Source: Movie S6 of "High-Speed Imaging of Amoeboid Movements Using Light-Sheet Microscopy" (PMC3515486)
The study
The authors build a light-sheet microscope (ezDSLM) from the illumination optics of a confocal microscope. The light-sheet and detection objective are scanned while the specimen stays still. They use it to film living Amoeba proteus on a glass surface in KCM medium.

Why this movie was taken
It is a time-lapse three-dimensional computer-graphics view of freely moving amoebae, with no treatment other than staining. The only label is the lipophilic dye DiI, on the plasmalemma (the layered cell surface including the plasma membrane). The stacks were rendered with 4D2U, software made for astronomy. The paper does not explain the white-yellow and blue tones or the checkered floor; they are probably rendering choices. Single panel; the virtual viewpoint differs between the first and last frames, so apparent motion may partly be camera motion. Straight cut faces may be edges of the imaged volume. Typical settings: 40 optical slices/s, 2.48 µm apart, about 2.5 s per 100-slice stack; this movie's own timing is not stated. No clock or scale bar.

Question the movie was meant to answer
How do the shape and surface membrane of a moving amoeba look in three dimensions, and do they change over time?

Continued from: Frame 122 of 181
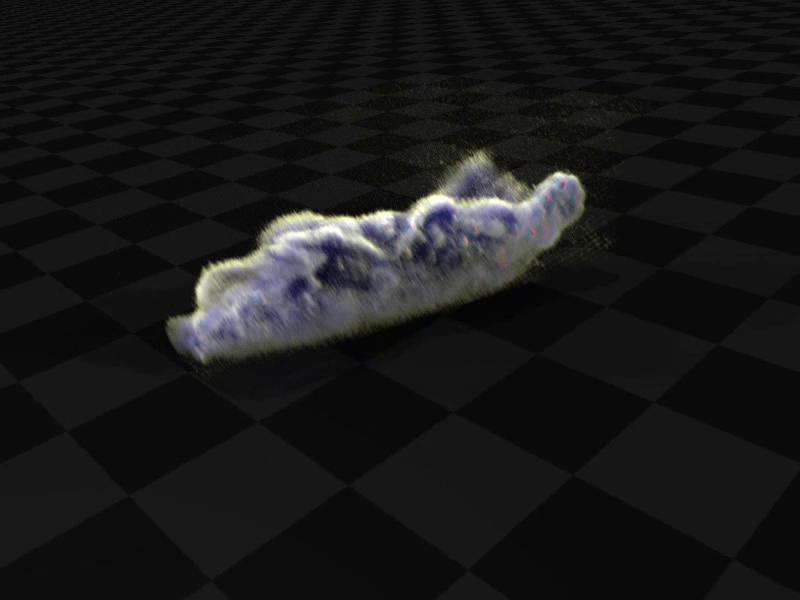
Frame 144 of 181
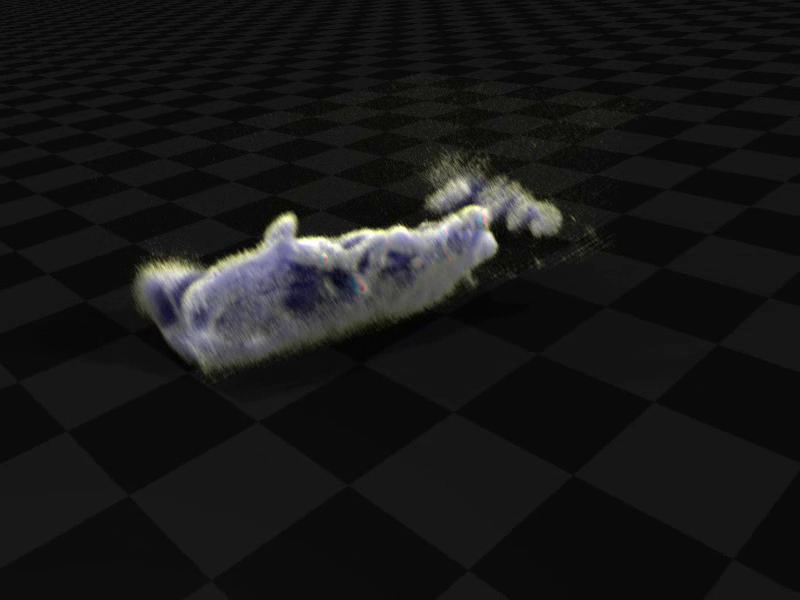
The amoeba is now reshaping steadily and with a direction. The blunt end withdraws step by step toward the body, leaving the knobby arm exposed and in place behind it. Meanwhile the opposite end fills out: its stub becomes a tall, round-topped section, and the lobed flank beside it becomes one broad, smooth-rimmed swelling. With the floor still, this best fits net transfer of cytoplasm away from the arm, probably endoplasm driven by contraction of the rear cortex, although the cell sliding through the volume boundary could contribute. The growing end is cut off, so a leading tip cannot be confirmed.

On top, the far tip of the mid-body lobe lifts into an upright finger, tallest about halfway through the interval, then shortens while leaning toward the advancing end. This may be a pseudopod that extended without substrate contact and began retracting. The mid-body folds become shallower as the swelling broadens. In other work, *A. proteus* is thought to wrinkle its membrane at the rear and unfold it farther forward (PMC9986612); the smoothing here would fit, though DiI cannot exclude membrane turnover.

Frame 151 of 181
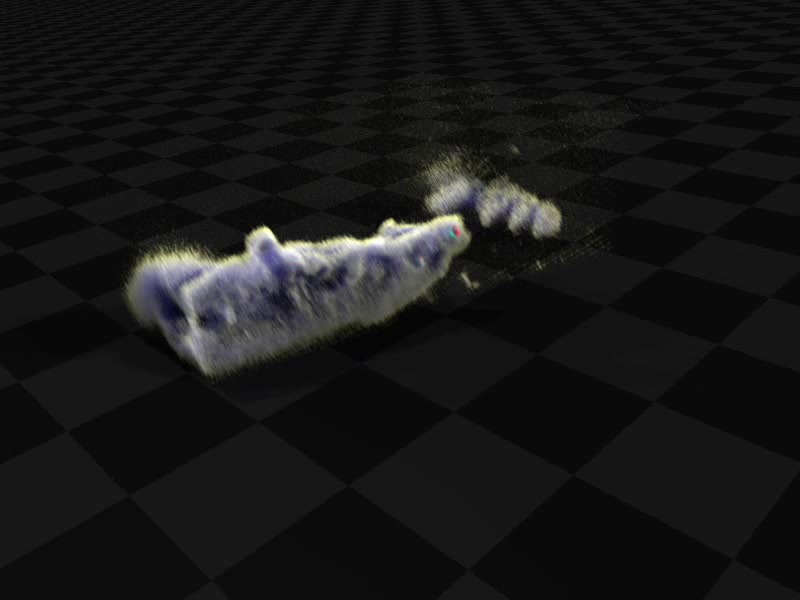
The amoeba keeps moving away from the arm. Its blunt end withdraws further, and its lower knob disappears between neighbouring frames, leaving one rounded tip. The finger on top shifts the same way by a similar distance while shrinking to a stub, so the surface and rear are travelling together. That favours crawling through the fixed volume boundary over a redistribution of cytoplasm alone; contraction of the rear cortex is the likely drive.

The broad swelling I described at the far end loses its rounded rim and becomes a mottled, sharp-cornered face, probably because the advancing cell now fills the volume's corner. Dark patches there also shift toward the far end, which could be endoplasmic flow or simply a new section.

The knobby arm stays put as the body leaves. It may be an anchored tail, but a separate cell or fragment is now more plausible, so my earlier "neck" may have been only contact. A small stained scrap also remains beneath the retreating tip, perhaps shed membrane or debris.

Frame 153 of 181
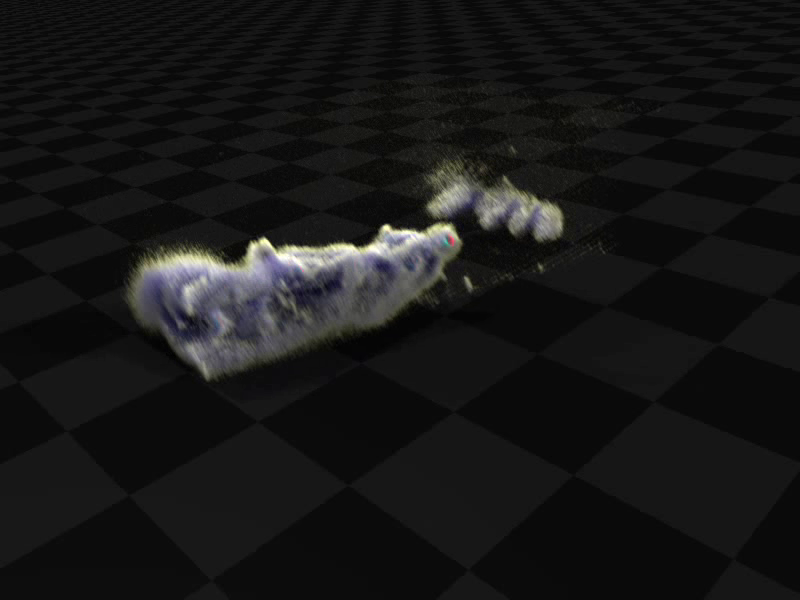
The amoeba continues its slow withdrawal from the arm: the blunt rear tip moves slightly farther inward and sinks, and the finger on top shortens to a low nub, as expected of a retracting pseudopod. The scraps on the floor also drop a little, so a small part of this sinking is a displacement of the whole specimen in the volume; the rest belongs to the cell. At the far end, the sharp upper corner gives way to a rounded shoulder above a dark hollow, while the lower corner stays cut. The cell surface there has probably turned inside the volume boundary, so the front is changing shape and not just filling the corner.

Between these states, the whole body goes low and smooth for one frame and then regains its relief, while its lower edge holds still during the drop. The stationary arm loses part of its structure at the same moment, which neither cortical contraction nor draining cytoplasm in the amoeba would explain. An incomplete or misaligned stack is more likely, as in the earlier one-frame collapse.

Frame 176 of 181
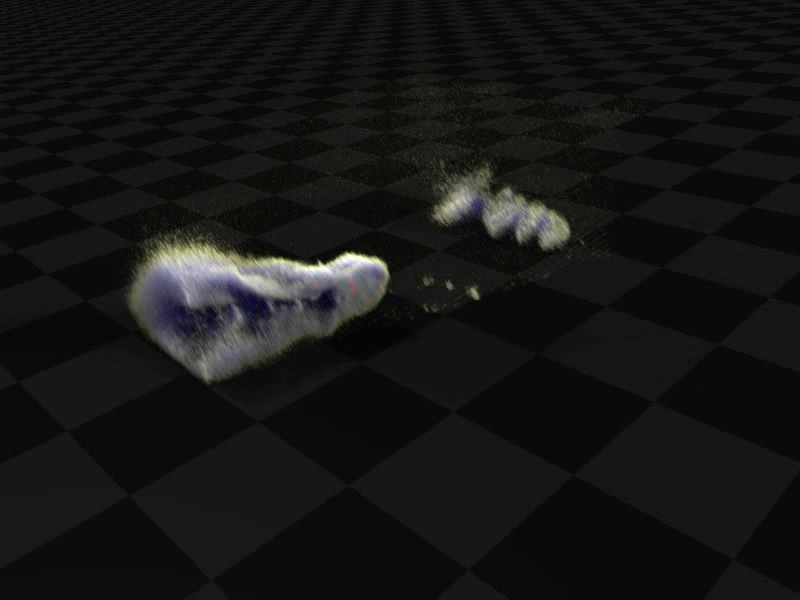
The amoeba keeps crawling away from the arm and becomes simpler in shape. Its rear withdraws steadily, and the small nub at the tip merges into a dome that forms just ahead of it, leaving one smooth, rounded tail behind a slight waist. The shrinking finger on top is gone within the first few frames. Twice, arm, scraps and amoeba jump together by a small step, which is a shift of the stack and not movement; the tail's withdrawal is several times larger and runs the other way. Contraction of the rear cortex is probably squeezing endoplasm forward. The front stays clipped at the volume's corner, so the shorter visible body most likely means cytoplasm is passing beyond it, not that the cell is losing volume.

The irregular flank relief gives way to a long, smooth fold above a dark hollow, running toward the tail. Surface gathered lengthwise as the rear narrows could look like this, and folding of the membrane at a contracting rear is described in other work (PMC9986612), though DiI cannot show whether membrane is also internalised.

The arm stays behind with no visible strand, strengthening the case for a separate cell or fragment. More stained scraps now lie uncovered along the vacated path; they could be shed membrane or debris.

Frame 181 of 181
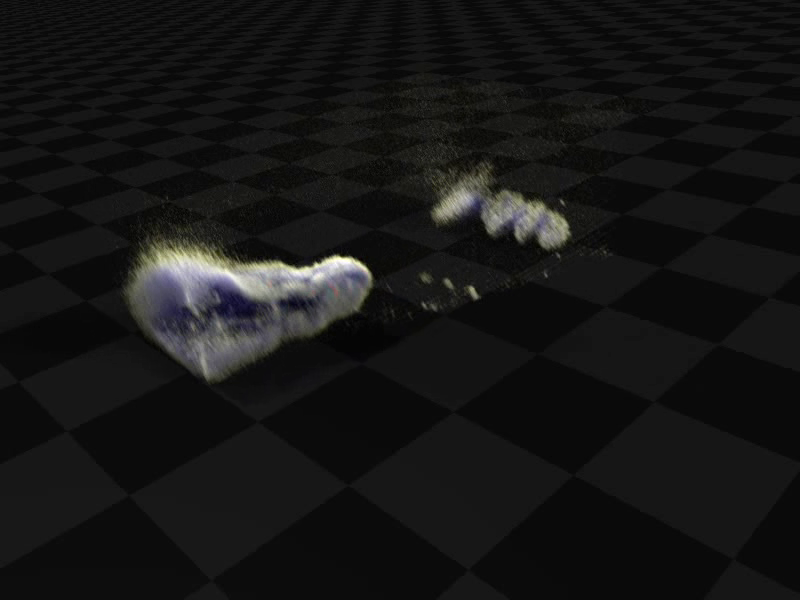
The amoeba keeps crawling away from the arm. Its rounded tail advances by small, fairly even steps while the clipped front stays at the volume's corner, so more of the cell is probably passing out of view. Contraction of the rear cortex, driving endoplasm forward, remains the likely cause. The mottling in the flank changes from frame to frame, but no patch can be followed as flow.

The surface is still being remodelled. The long flank fold becomes shorter and less distinct toward the tail, and the hollow beneath it narrows there and is crossed by a pale ridge. Membrane is probably being refolded as the rear shortens, although DiI cannot exclude internalisation. The fringed specks travel with the tail, so they may mark a real, strongly stained spot despite their processed colours, which softens my artefact reading.

The arm and scraps stay behind, so a separate cell or fragment remains plausible. Overall, the amoeba's folds and lobes do change during movement, but the unstated timing prevents a speed estimate.

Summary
*Amoeba proteus* crawls, in the account from other work, by contracting an actomyosin cortex that drives fluid endoplasm into pseudopods. DiI marks only the plasmalemma, so this movie shows the resulting surface, not flow or force. Times are frame numbers because the timing is unstated.

From frame 1 to 118, the amoeba keeps one lobed, deeply grooved shape while the view turns, almost certainly a single stack. At frame 119 the view stops turning and the cell starts to change: the lobe near the cut far end rounds up, the mottling rearranges, and the blunt corner beside the arm draws inward. The one-frame collapses at 121 and 152 are probably faulty stacks, because the arm is affected too and the shape returns at once. From 122 to 181 the rear withdraws steadily from the knobby arm and the far end fills and is clipped by the imaged volume. A finger on top rises until about 133, shortens, and is gone by about 158. Small jumps at 153–154 and 168 move the arm and scraps as well, so they are shifts of the stack. The cell ends with a smooth, rounded tail and fewer lobes. Rear contraction pushing cytoplasm forward is the likely cause. The arm stays behind.

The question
The movie answers this partly. In three dimensions, the amoeba is a thick body with blunt lobes and deep surface folds, best seen from changing angles in frames 1, 32 and 83. One whole side, including the blunt corner, is a cut through the cell, so its mottling and pits are probably interior and not surface. Both shape and surface change over time: between 122 and 181 the lobed body becomes a broad front with one rounded tail, the mid-body folds become shallower by 144, and a long flank fold forms by 176 and shortens by 181. The stillness before 119 says nothing about the living cell. Clipping hides the leading end, and without a scale or timing, speed, volume and membrane area cannot be judged. DiI cannot distinguish unfolding from membrane turnover.

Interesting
1. The knobby arm and small stained scraps remain after the rear leaves (144–181). The arm could be a separate cell or a detached fragment, and the scraps shed membrane or debris. That they stay is clear; their origin is uncertain. Nuclear staining, uncropped imaging and unstained controls would help.

2. The mid-body folds become shallower as the far end swells (122–144), and a lengthwise fold later appears as the rear narrows (176). This would fit the proposal from other work that *A. proteus* wrinkles its membrane at the rear and unfolds it farther forward (PMC9986612). I have low to moderate confidence, because clipping changes what is visible. Whole-cell area measurements, with membrane marks that can be followed and an endocytosis tracer, could test this.

3. The finger on top lifts, then shortens while the body moves on (122–158). It may be a pseudopod that failed to attach. I am moderately sure that it retracted, but unsure why. Imaging substrate contacts together with DiI, on more and less adhesive glass, would test whether unattached pseudopods retract sooner.

